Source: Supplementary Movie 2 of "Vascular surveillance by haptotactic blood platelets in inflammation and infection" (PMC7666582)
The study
The authors examine how single blood platelets, which have no nucleus, interact with adhesive surfaces, especially fibrin(ogen), in inflammation and in clotting.

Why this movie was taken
It belongs to the in vitro work on substrate mechanics. Activated, washed platelets (human unless stated otherwise) are filmed on coated coverslips, usually at 20 s per frame. The file joins several clips, so the clock may restart. The opening clip overlays a transmitted-light image (grey) with green, most likely AlexaFluor 488-labelled fibrinogen coating the glass. Other parts should show cross-linked fibrin and fibrin treated with plasmin, an enzyme that cuts fibrin; their exact order and layout are unsure. In the plasmin part the fibrin(ogen) brightness was normalised over time. The last clip is phase contrast, with Stable RGD (integrin-binding peptide covalently bound) on the left and Fragile RGD (held by a biotin-neutravidin link that can rupture under force) on the right; yellow lines appear to be cell tracks. It ends at 40 min. Scale bars 10 µm.

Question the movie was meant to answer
How do platelet shape, position and the labelled substrate change over time, and do they differ between substrates?

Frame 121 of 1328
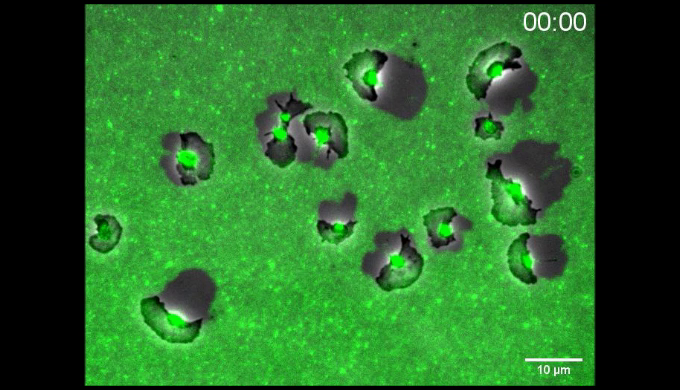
These are activated human platelets, small cells without a nucleus, on glass that is most likely coated with labelled fibrinogen. In platelets generally, the integrin αIIbβ3 grips fibrinogen and couples it to actin. Actin polymerisation pushes out a thin lamellipodium, while myosin pulls the adhesions inward. If the ligand holds, the cell spreads and tugs in place; if it tears off, the cell can gather it up. The experiment asks how the strength of the ligand's anchorage affects platelet shape, movement and substrate removal, here beginning with a fibrinogen coat.

Although the clock reads zero, the platelets have already been at work. Most sit beside a patch stripped of fibrinogen, often about as large as the cell, and carry a dense fibrinogen deposit at the cell body. Ligand lost from the glass and concentrated on the cell favours mechanical collection over digestion alone, though one frame cannot exclude some proteolysis. Several platelets are polarised half-moons, with a broad lamellipodium over intact coating and the cell body facing the bare patch, so they have probably moved away from it. Others have cleared irregular areas on more than one side and look less polarised, while the smallest have cleared little. Actual migration remains to be shown.

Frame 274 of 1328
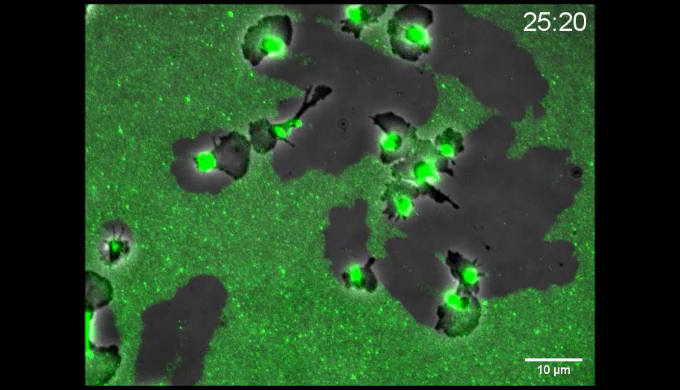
The platelets do migrate, confirming the earlier inference, and they clear fibrinogen as they go. The most polarised cells keep a lamellipodium over intact coat with the fibrinogen-laden body behind, turning their patches into long bare tracks. One near the top ends roughly 19 µm from its start after 25 min, about 0.75 µm/min, and another leaves the field. Pulling through integrin-actin linkages probably detaches the ligand, and its loss behind the cell may help keep the front pointing toward fresh coat.

Steering fits this. A large platelet reaches ground cleared by its neighbour, then turns toward remaining fibrinogen, trailing a thin tail over bare glass; the detour makes its path the longest, at least 23 µm, although it ends only about 17 µm from its start. Several cells converge on that same shrinking island. Local ligand differences may guide them, though contact could contribute.

Not every platelet travels: the small leftmost cell clears the coat around itself while shifting only 3-4 µm, and one on largely cleared ground stretches but ends where it began. The tracks stay bare, so little ligand is replaced. General dimming of untouched coat probably reflects bleaching, not removal.

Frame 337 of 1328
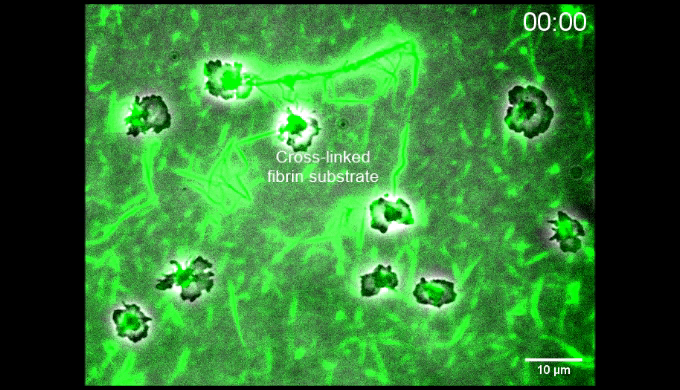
These are different platelets, now on cross-linked fibrin, so the restarted clock opens a comparison rather than continuing the earlier migration. Thrombin-cut fibrin assembles into fibres, and in clots factor XIIIa joins them covalently, so integrin pulling should remove material less easily than from the fibrinogen coat.

The platelets fit that expectation so far: they are spread, mostly with lobed lamellipodia around much of the edge, and none sits beside a broad bare patch or track. A few are lopsided, with fibrin massed on one side and lamellipodium on the other, so polarity is not absent.

They probably are pulling. Long fibrin strands run straight into several cells, and one fans out from a platelet into a mesh of fibres, as if traction were gathering the network into bundles. Dense fibrin at many cell centres would fit this too, though strands could have formed before the cells attached. Whether the cells stay put needs later frames.

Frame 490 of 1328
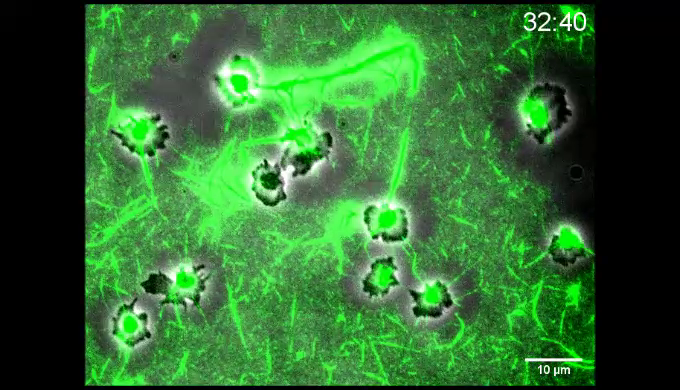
The platelets on cross-linked fibrin pull hard but barely travel: the original cells shift no more than about 4 µm in 33 min, against 9-19 µm in 25 min for most of the migrating cells on fibrinogen. Lamellipodial lobes keep reshaping around their edges, while fibrin condenses into a compact mass at most cell bodies. One kinked strand straightens within 7 min and stays taut, as actomyosin traction would produce.

My expectation of little removal was too strong. Bare areas grow near several cells, most broadly at the upper left and right edge, where fibres draw out toward two platelets before disappearing from the glass. Connected fibres probably transmit force beyond the cell's footprint, although proteolysis or an out-of-view cell could contribute. Many thick strands remain, perhaps tethering their cells.

A platelet settles from suspension after about 24 min and spreads beside the central cell by 32:40. Its centre lacks the dense fibrin its neighbours carry, consistent with collection taking time after attachment.

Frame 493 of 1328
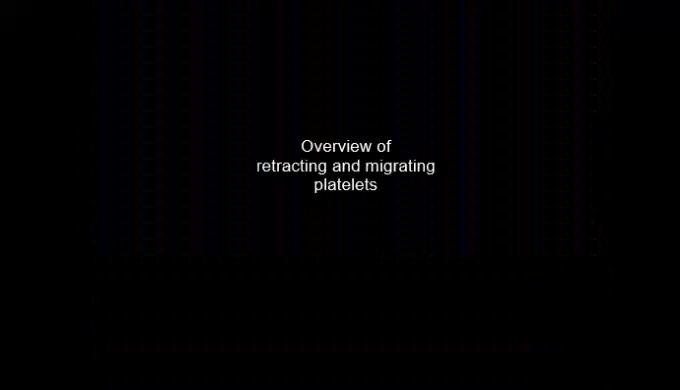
The platelets on cross-linked fibrin are no longer in view: a title card, "Overview of retracting and migrating platelets", ends that clip, so this interval adds no new evidence about the cells. The title does name the two behaviours to compare. "Retracting" probably means platelets hauling fibrin inward while staying put, as in clot retraction, rather than cells shrinking back their own edges. That reading fits the cells just seen, with taut strands and condensed fibrin but little travel.

Both behaviours could come from the same integrin-actomyosin pulling. Where the ligand tears free, as the fibrinogen coat did, the cell can clear it and advance; where fibres hold together and stay anchored, the force goes into tension and bundling. If so, the overview should show migrating cells leaving bare tracks and retracting cells tethered to dense fibrin, perhaps with intermediates, since some removal also occurred on cross-linked fibrin.

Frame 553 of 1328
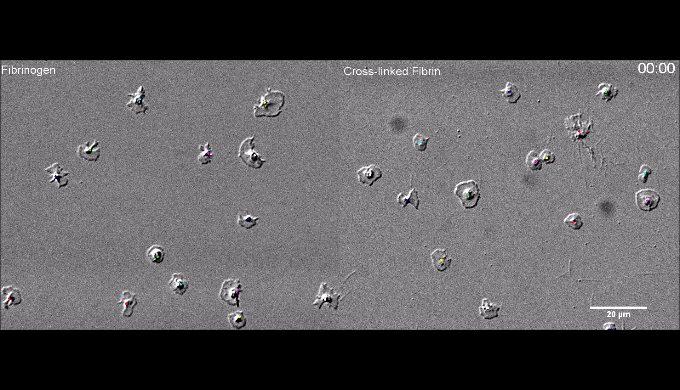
These are new platelets filmed side by side on fibrinogen and cross-linked fibrin, and shape already hints at the two behaviours before any travel can be judged. On fibrinogen, several cells are polarised: the thick body sits at one edge and a lamellipodium fans out opposite, the half-moon form that migrated earlier. On cross-linked fibrin, the largest cells keep the body near the centre of an almost complete lamellipodial ring, as expected if pulling is balanced on all sides.

The split is not clean. Some fibrinogen cells are round or spiky, and one fibrin cell is bow-tie shaped, probably drawn between opposing attachments. A ragged platelet on fibrin lies beside wavy strands, probably fibres it is gripping. Without the labelled substrate, clearing cannot be read directly here.

The marks on the cell bodies are presumably track starting points, so displacement over the coming minutes will test whether polarity predicts migration.

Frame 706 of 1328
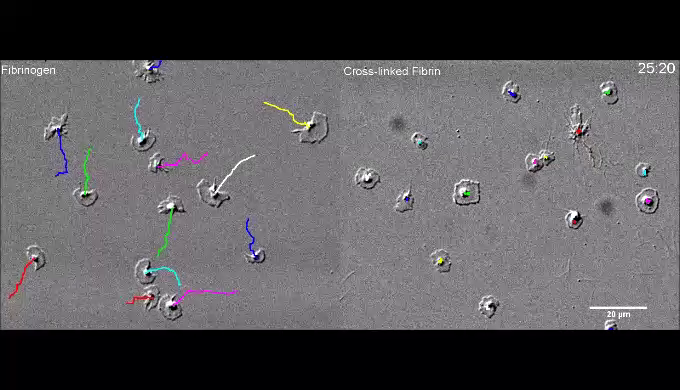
Platelets on fibrinogen turn their pulling into travel, while those on cross-linked fibrin mostly stay anchored. In 25 min the tracked fibrinogen cells still in view move about 9-23 µm, whereas those on fibrin shift only a few micrometres or less. Fibrinogen cells head in many directions, arguing against flow or stage drift.

Starting polarity predicts when they leave rather than whether they can. Already half-moon cells advance early; two rounder ones near the bottom barely move for 4 min, then form a one-sided lamellipodium and travel with the body behind, one along a curve. Probably, uneven ligand detachment breaks symmetry.

Meetings redirect some cells. On the left, a spiky platelet runs into its neighbour by about 6-8 min, turns roughly 90° and leaves one way while the neighbour continues the other. The fast leftward cell turns near where a neighbour's track began. Stripped ground or contact could explain either, as the coat is unseen.

On fibrin, edges keep reshaping: the bow-tie cell becomes compact, and the ragged cell extends radial processes. A bright, unspread body sinks from suspension at about 20-22 min and settles onto one lower-right cell. The lack of travel isn't inactivity; firm fibres probably hold these cells against their own traction.

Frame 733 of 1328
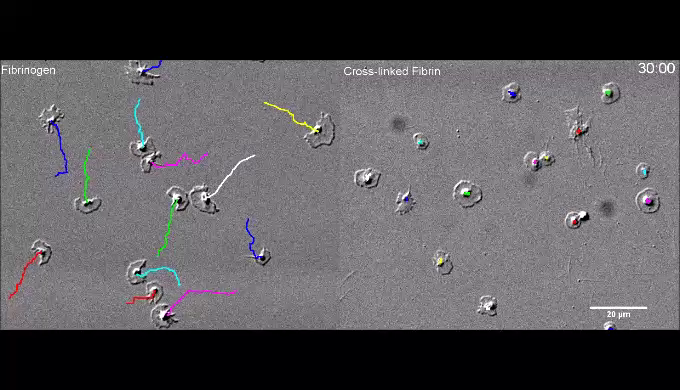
Platelets on fibrinogen keep converting traction into travel, with no sign that the behaviour is running out by 30 min. Most advance another 2-4 µm in under 5 min (up to about 0.9 µm/min), including the lowest cell, with the lamellipodium generally ahead of the body. Persistent movement this late implies that adhesions are still renewed at the front and released or torn free behind it, though the coat itself is unseen.

Two pairs now come edge to edge: one near the top and one near the middle, whose paths converge. Neither pair clearly springs apart, so strong immediate repulsion is not evident. They may be approaching the same remaining fibrinogen, but chance meetings are equally possible.

On cross-linked fibrin, bodies hardly move while edges remodel: the square platelet becomes round, and the ragged cell's radial processes partly withdraw. The bright body that landed on one lower-right cell slides off to that cell's edge, still compact. Its arrival from suspension makes it probably an unspread platelet rather than a bulge of the cell's own membrane.

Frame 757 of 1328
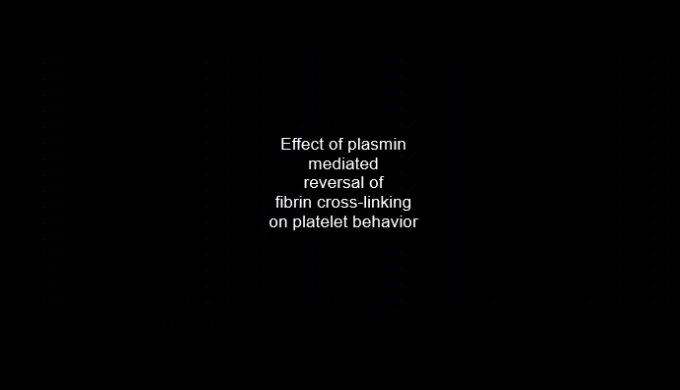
Both groups of platelets collect their ligand, but only those on fibrinogen turn collection into travel. A still view of the substrate, apparently the same field at the end of tracking, shows bare fibrinogen lanes matching the migration paths, each ending at a cell carrying a dense deposit. The left-hand pair that met and parted has left a bare X, cleared right across the meeting point. Coat remains around the middle pair's meeting point, and the fast leftward cell's turn does border cleared ground, although the timing of that clearing is unknown.

On cross-linked fibrin, most platelets have cleared a halo around a dense core, with strands crossing it radially. Several halos reach clearly beyond the lamellipodium, so fibrin is probably drawn in from past the cell edge through connected fibres, although earlier wider spreading or proteolysis could contribute. Anchorage therefore doesn't prevent removal; probably balanced inward pulling and tethering strands hold the body centrally. The ragged cell coincides with a large fibrin mass, supporting fibre gripping, while the probable newcomer lacks an obvious core.

Plasmin comes next. Plasmin cuts fibrin chains rather than undoing the cross-links themselves; if tethering is what holds these platelets, weakening the network should let some migrate.

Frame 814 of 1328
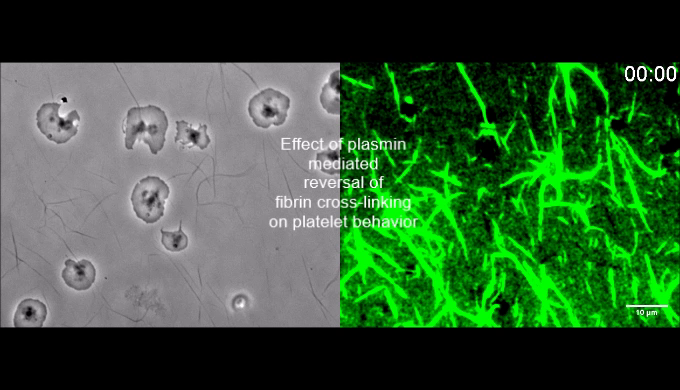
Platelets here start from the anchored state, giving a baseline for asking whether plasmin frees them. These new cells are mostly spread, with a lamellipodium around much of the edge and a dense central body, much like those on cross-linked fibrin. The two views appear to show the same field: strands run into three of the upper cells in both, so these cells are probably tethered.

Clearing is still slight. Small bare spots lie at several cells, but no long tracks are present and fibrin between cells is largely intact. The arched upper platelet has a cleft in its edge over one bare spot, perhaps where adhesion failed, making it a candidate for early polarisation. A small round cell remains unspread.

Some star-shaped fibre bundles have no platelet at their centre, so bundling alone is weaker evidence of traction than I earlier implied; it can probably arise during fibrin assembly. Plasmin's timing isn't shown, and normalised brightness could hide uniform fibrin loss, so later migration and fibre breakage are the better tests.

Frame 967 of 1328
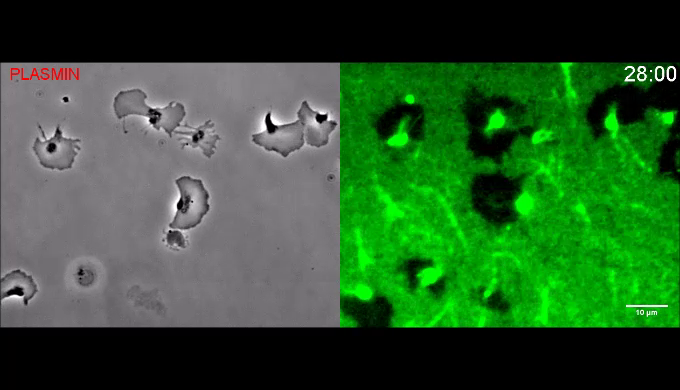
Plasmin, marked from 3 min, gradually dissolves the fibre network, and several anchored platelets polarise and begin to move while it thins. Strands stay sharp until about 18 min, then fade; several still remain at 28 min. The brighter background between cells is probably a product of normalisation, not new fibrin.

The central platelet shows the order best: it first pulls a fibre bundle inward and stretches, then, as its connecting strand fades, becomes a half-moon. Its body moves roughly 7 µm in all, about 5 µm of it between 22 and 25 min, briefly trailing a thin tail and carrying dense fibrin away from its bare patch, as if a rear attachment had given way. The lower-left corner cell likewise leaves cleared ground, and the right-hand pair turn into adjoining half-moons and start to advance. This supports tethering as the restraint, although plasmin can also activate platelets directly, mainly through PAR4 (PMC6524877).

Release is uneven. The arched cell I picked for early polarisation instead stretches into two opposing lobes and stays, probably pulled both ways. Another lower-left platelet loses its lamellipodium between 19 and 21 min and rounds up, perhaps from lost adhesion or ballooning, but keeps its fibrin deposit.

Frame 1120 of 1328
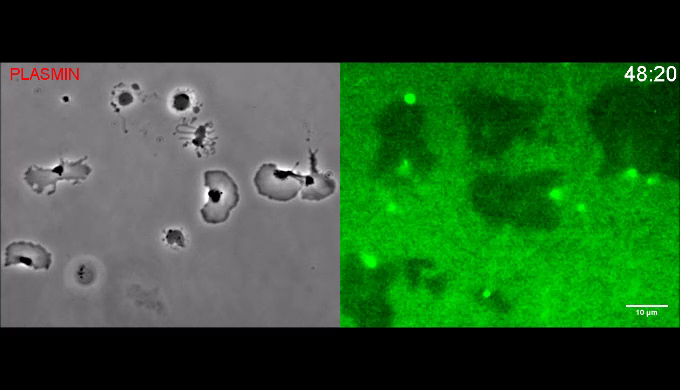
Plasmin keeps weakening the network, and polarised platelets now travel much as they did on fibrinogen, clearing ground behind them. The remaining strands fade over roughly the next 10 min. The right-hand pair moves farthest, about 11-15 µm in 20 min, side by side, leaving one broad bare area. The central cell advances about 8 µm, lengthening its patch into a track, and the lower-left corner cell moves similarly.

The arched cell shows what happens without a single front: its two lobes pull apart until only a thin bridge joins them. Both lobes then collapse together between 39:20 and 40:00, breaking into droplets and rounding up while the bridge is still intact; the bridge fades only over the following minutes. Tearing therefore did not start the collapse. Such abrupt, cell-wide loss of spreading suggests an internal switch, perhaps a calcium surge: in other platelet work calcium drives integrin closure and cytoskeletal breakdown (PMC5054341). Sudden loss of adhesion is also possible.

Collected fibrin shrinks gradually on most migrating cells and on the platelet that rounded earlier, as plasmin digestion would produce. On the arched cell it vanishes in the same step as the collapse, so there it was probably released. The paler bare patches probably reflect brightness normalisation, not refilling.

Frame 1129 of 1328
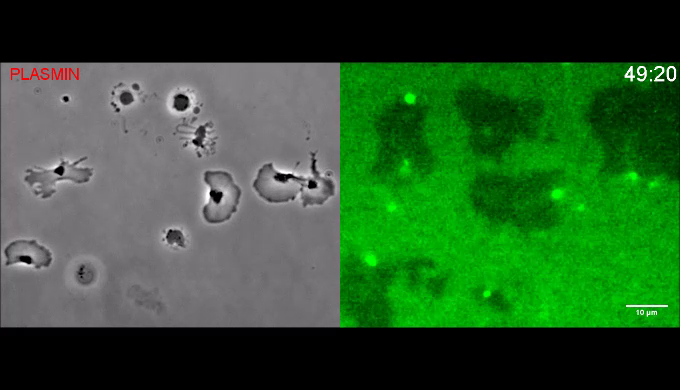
Over this single minute the polarised platelets keep creeping forward under plasmin, so release from the network still supports steady movement. The right-hand pair and the central cell advance about 0.5-1 µm, with their collected fibrin riding along at the rear of the lamellipodium. That is close to their earlier pace, although steps this small are only roughly measurable. A dark strand still joins the pair's bodies; no comparably bright fibrin bridge lies there, so it may be a membrane tether.

Lamellipodia change faster than cell bodies. The left-hand platelet's lower edge becomes deeply notched, and the rightmost cell's smooth front turns ragged. Local loss of adhesion or uneven contraction could explain both, perhaps as plasmin thins the ligand, but normal cycles of protrusion and retraction are equally plausible over one minute.

The rounded and spiky platelets stay put, and the bare patches barely change, so movement remains confined to cells that retain an organised lamellipodium.

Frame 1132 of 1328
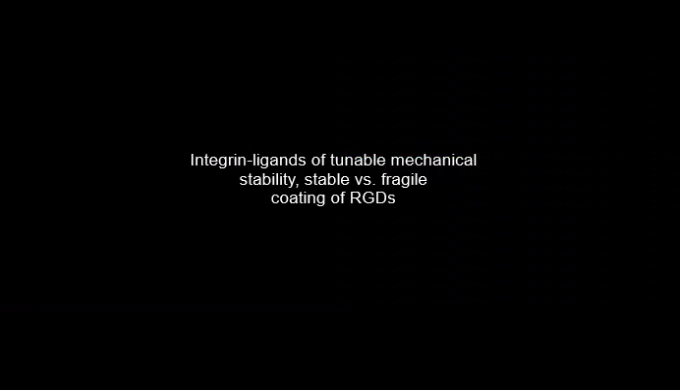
The plasmin-treated platelets have left the view, so this title card adds no new evidence about cell behaviour; it introduces a cleaner test of ligand anchorage. Fibrinogen and cross-linked fibrin differ in architecture as well as strength, and plasmin can act on platelets directly. Here the platelets' integrins are offered the same short RGD motif, held either covalently or through biotin-neutravidin, with no fibre network to tether them.

Biotin-neutravidin is strong for a non-covalent bond, but in other adherent cells integrin forces can rupture closely related biotin-streptavidin links. If ligand detachment is what lets platelets break symmetry and advance, those on fragile RGD should become half-moons and travel, while those on stable RGD should spread and pull in place. Similar movement on both would weaken that idea. In phase contrast, RGD loss would have to be inferred, and differences in ligand density or surface chemistry could also contribute.

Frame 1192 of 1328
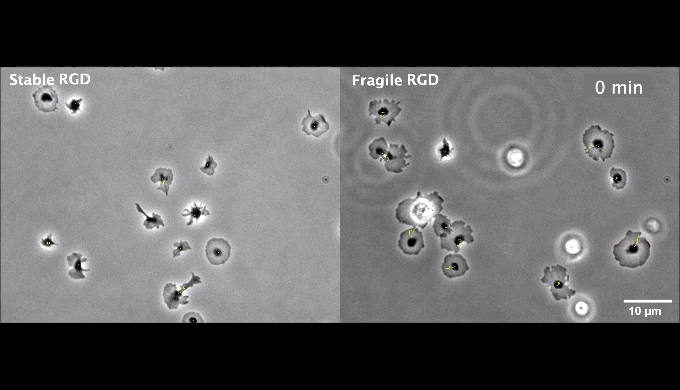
Platelets grip and spread on both RGD coatings, so the short motif alone supports lamellipodium formation without fibrinogen or a fibre network, probably mainly through αIIbβ3. The clip is at 0 min, so migration cannot be judged yet.

Starting shape doesn't match my prediction. On fragile RGD, most platelets have a ragged lamellipodium around much of a dense body, although the body sits off-centre in a few. On stable RGD, shapes vary more: one cell is an almost perfect ring, others are spiky, one trails a long process, and another is stretched between two lobes. Stretching would fit strong traction on adhesions that don't yield, but the spiky cells may simply be spreading poorly.

Short track marks already lie on several cells, up to about 2-3 µm and mostly longer on fragile RGD; whether they record earlier movement is unclear. Bright round bodies on the fragile side, one overlying a spread cell, are probably unattached or ballooned platelets, so they say little about traction.

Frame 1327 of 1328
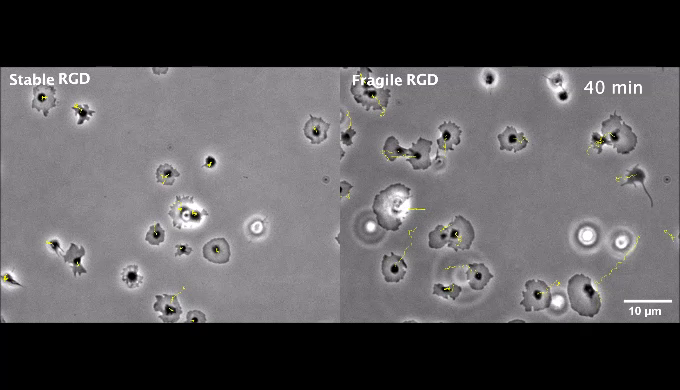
Weakening the ligand's anchorage lets platelets turn traction into travel even without a fibre network, answering the fibre-architecture objection. On fragile RGD, the large lower-right cell steadily moves about 13 µm in 40 min. By 19 min its body has shifted to the rear of a broad lamellipodium, forming the half-moon predicted earlier. Several others move roughly 4-7 µm in different directions, arguing against drift. One of them loses its lamellipodium at about 33-35 min and stops as a spiky body with a long thin process. That process points away from its track, so it is not a tail left by migration.

On stable RGD, most original cells shift no more than 2-3 µm. Their edges still remodel, and the lower two-lobed cell draws in its long process, moving about 4 µm, so anchorage limits travel without stopping activity.

Integrin pulling probably ruptures biotin-neutravidin links, making adhesion uneven, though RGD loss isn't visible. The split is partial: many fragile-side cells stay ragged or move little, and travel is generally shorter than on fibrinogen. Some links may resist rupture, while differences in ligand density or crowding could contribute.

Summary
Platelets pull on integrin ligands through actin and myosin, and ligand anchorage appears to decide whether that pulling yields travel or tension. On fibrinogen, cells already beside bare patches at 0 min, many of them half-moons, carried dense deposits and left bare tracks, one ending about 19 µm from its start in 25 min. On cross-linked fibrin, platelets spread, straightened strands and condensed fibrin, yet shifted no more than about 4 µm in 33 min. Tracking repeated the contrast: 9-23 µm on fibrinogen in 25 min, a few micrometres or less on fibrin. With plasmin, strands thinned from about 18 to 38 min; while they thinned, several anchored cells polarised, cleared ground and moved, whereas others rounded up or stayed. On RGD without fibres, one fragile-side cell moved about 13 µm in 40 min and several others 4-7 µm; most stable-side cells stayed within 2-3 µm. Probably, ligand detaching under a cell makes adhesion uneven and lets the lamellipodium advance on one side. A companion movie supports the myosin part: with myosin II inhibited, platelets on fibrinogen spread but stayed put and left no bare tracks.

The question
The movie answers clearly for fibrinogen versus cross-linked fibrin. Platelets on fibrinogen polarise, travel and strip long tracks (frames 121-274, 553-757); those on fibrin remain mostly centred, reshape their edges and gather fibrin, clearing halos that often reach beyond the cell edge (337-490, 553-757). Plasmin shifts several cells from anchored to migrating (814-1129), but its direct effects on platelets, gaps in the recording and normalised brightness limit that test. Fragile versus stable RGD gives a partial answer (1192-1327): shape and travel differ, but responses overlap and RGD removal is unseen. Anchorage strength is therefore well supported as the cause, but neither traction force nor bond rupture was measured.

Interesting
Platelets on fibrinogen turn near cleared ground, and several converge on remaining coat; one turned about 90° after meeting a neighbour, leaving a bare X. They may steer by local ligand loss. I am moderately confident of the turning, less of the cause, since contact could contribute. Patterned bare stripes with isolated single cells would test it.

One plasmin-treated platelet stretched into two opposing lobes joined by a thin bridge. Both lobes then collapsed within 40 s, at about 40 min, with the bridge intact, and its fibrin deposit vanished in the same step. A signal spanning the cell, perhaps calcium, may have switched off adhesion and shape together. The timing is clear, the cause is not, and this is a single cell. Calcium and phosphatidylserine imaging, with and without plasmin, would test it.

Two plasmin-treated platelets travelled side by side, leaving one shared bare area and joined by a dark strand (frame 1120). They may be mechanically coupled, although a shared ligand front could align them. Confidence is low; membrane labelling and laser cutting of the strand would test whether their paths diverge.

